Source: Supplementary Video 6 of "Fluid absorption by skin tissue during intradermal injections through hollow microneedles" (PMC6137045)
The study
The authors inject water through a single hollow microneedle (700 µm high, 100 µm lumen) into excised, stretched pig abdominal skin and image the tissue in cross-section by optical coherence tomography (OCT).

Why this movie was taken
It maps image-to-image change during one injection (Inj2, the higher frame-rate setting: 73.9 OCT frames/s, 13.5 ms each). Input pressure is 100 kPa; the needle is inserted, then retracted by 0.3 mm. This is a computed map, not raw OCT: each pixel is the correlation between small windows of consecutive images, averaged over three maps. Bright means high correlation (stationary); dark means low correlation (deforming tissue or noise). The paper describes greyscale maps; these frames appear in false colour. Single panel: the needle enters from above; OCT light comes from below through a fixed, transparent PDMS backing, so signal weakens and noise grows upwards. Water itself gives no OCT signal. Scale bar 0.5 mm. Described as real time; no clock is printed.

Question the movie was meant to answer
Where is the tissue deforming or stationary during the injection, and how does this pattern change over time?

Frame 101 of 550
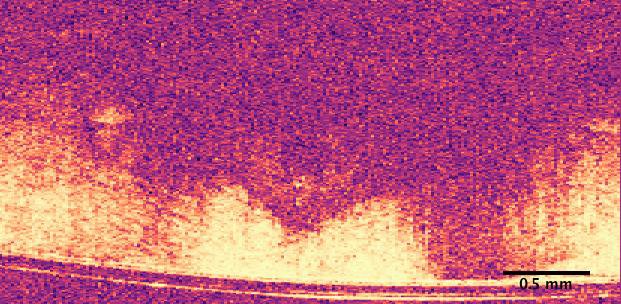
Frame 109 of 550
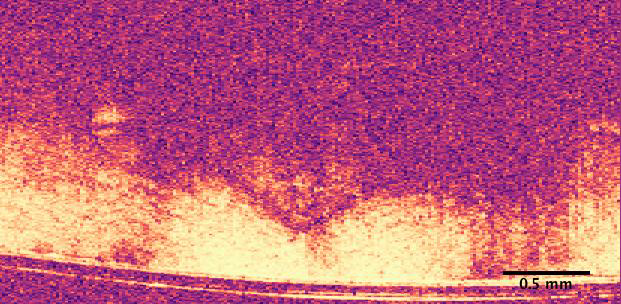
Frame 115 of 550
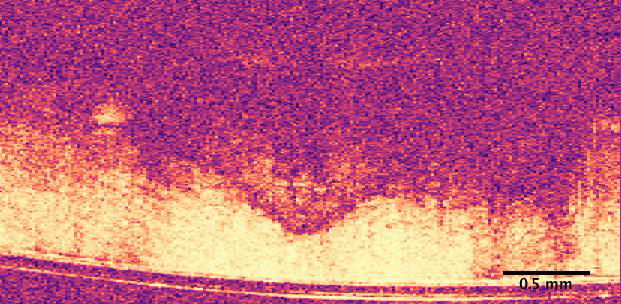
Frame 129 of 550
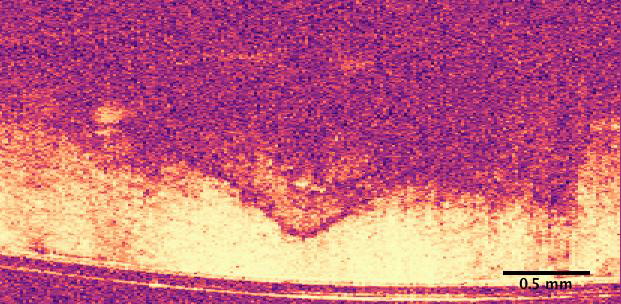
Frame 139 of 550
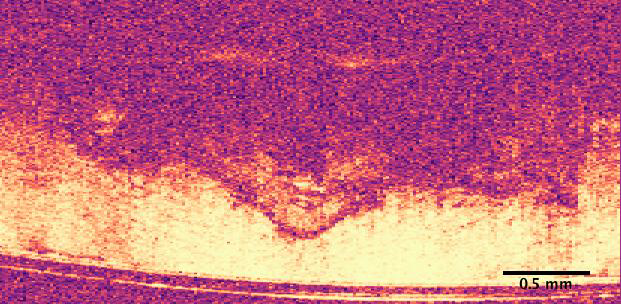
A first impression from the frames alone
The outward-travelling deformation may not die out but slow greatly and leave the field seconds later. The notes treat the travelling off-axis zone (101-115) and the later margin strips as separate, and call the strips possible scan instability. In sequence, the outermost strip lies progressively farther out: inside the margin through about 173-247, slightly farther out at 314-345, farther again at 359-392, against the margin by 408-423, and almost gone by 439 except near the backing. A steady outward drift in one direction is not expected of random scan instability. It could be the same front, fast at first and later roughly a hundred times slower. Inference: water or a slip front keeps spreading between collagen layers and slows as the cleft lengthens. Caution: a weakly correlated column already exists near there in frame 1, so some inner strips may be fixed anatomy.

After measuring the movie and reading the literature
Late edge strips probably mark a closing gap
In one injection, thin streaks that drift near the right edge seconds after the start are probably optical shadows from a small gap closing beneath the skin, rather than a slowed continuation of the deformation spreading through the tissue.

The reader proposed that the fast deformation zone to the right of the needle does not die out but slows about a hundredfold and drifts out of view. Two limits come first: the converging strips occur in 1 of 2 injections available, and no pressure-free, wider-field or rotated scan exists, so their cause is inferred.

The drift exists but was incompletely described. After retraction the fast zone sweeps outward at about 2.2 mm/s and fades near x 570-577 by frame 140. For some 80 frames nothing advances. From about frame 229 two strips appear. The inner moves outward at 0.08 mm/s; the outer, near x 603, later moves inward. They meet near x 594 around frames 373-388 and fade. The edge signal near frame 420 is a third event. A single outward-moving front would not have a partner that comes to meet it.

Raw OCT suggests another cause. A thin clear gap with a bright upper wall lies between dermis and PDMS under these columns, even before retraction. The wall descends step by step and the gap later fills. In raw brightness the strips are dark, full-depth lines closing as a V. Light enters from below, so the edge of such a gap would shade the tissue above, and a moving shadow lowers correlation without deformation. Bubble-border shadows are known in retinal OCT.

Several measurements do not fit neatly. The dark gap keeps roughly its width while the strips converge, first deepens, and outlasts them by about half a second. Tracking of the raw line lapsed at 4 of 13 listed points. Tissue displacement across the strips is small but not zero, up to about 3 µm vertically and 6 µm laterally. The second injection gives only a weak strip, which drifts off the gap's inner edge. I therefore put the gap-shadow reading at about 75%, and real local re-contact of tissue with the backing at about 13%.

On the opposite flank, raw tracking shows a band of apparent inward sliding that spreads outward from about 1.06 to 1.63 mm over 0.4-3.8 s while slowing. That is one flank of one injection, with late positions capped by the field edge. The paper already reports outward, slowing growth; sliding and its speed are unproven.

Conclusion: the strips are real signals, but not supported as a slowed deformation front; a closing interface gap is the likelier source. Full-depth vertical streaks near the backing in this map should not be read as deforming tissue without checking the raw images.

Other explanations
1. Same deformation front, slowed (first reader): ~8%. For: starts near where the fast front stopped; ~1 px motion near the strip is not excluded. Against: ~80 quiet frames; inward-moving partner; convergence and disappearance; no displacement step above ~6 µm.
2. Real local re-contact or peeling of dermis on PDMS, i.e. tissue motion at the gap instead of optics: ~13%. For: a closing gap needs some motion, and 4-6 µm lateral differences were measured. Against: strips are also dark full-depth lines in raw brightness, as shadows are. It cannot be cleanly separated from the leading explanation.
3. Scan instability: ~2%. Against: strips move, appear in brightness, absent for 80 frames before retraction. No pressure-free control.
4. Fixed anatomy flickering: ~2%. The fixed weak columns (x~545-560) do not move; the strips do.

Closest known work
PMC7664107 (opened, passages), nearest for the strips: shadows at bubble borders in retinal OCT (11 of 13 perfluorocarbon cases, the gas case; text on silicone oil is mixed). Same: an edge of a foreign clear pocket shades tissue beyond it. Differs: static pockets in the eye. Left as new: only the moving, closing version in a skin correlation map, an artefact.
PMC6137045 (opened): source; outward slowing growth reported, strips not found in what I read.
PMC5454344 (opened, passages): steady-state theory of a poroelastic cylinder under radial injection; no skin data or slip front.
PMC7358920 (not opened, abstract opening only): subretinal fluid as a source of error in OCT decorrelation signals.

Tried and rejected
Fixed strips switching on and off: rejected by kymograph. Scan instability: not expected from moving strips, but no pressure-free control. Single continuous track: rejected. Lasting displacement: at most ~0.6 px vertical and ~1 px lateral; left flank and fast zone serve as positive controls. Straightened coordinates on the right gave larger differences across x 584-608 (~1.6 px vertical over raw 440-600) but the scale bar enters that window, so I discounted them. Inj1 backing-intensity kymograph was uninformative.

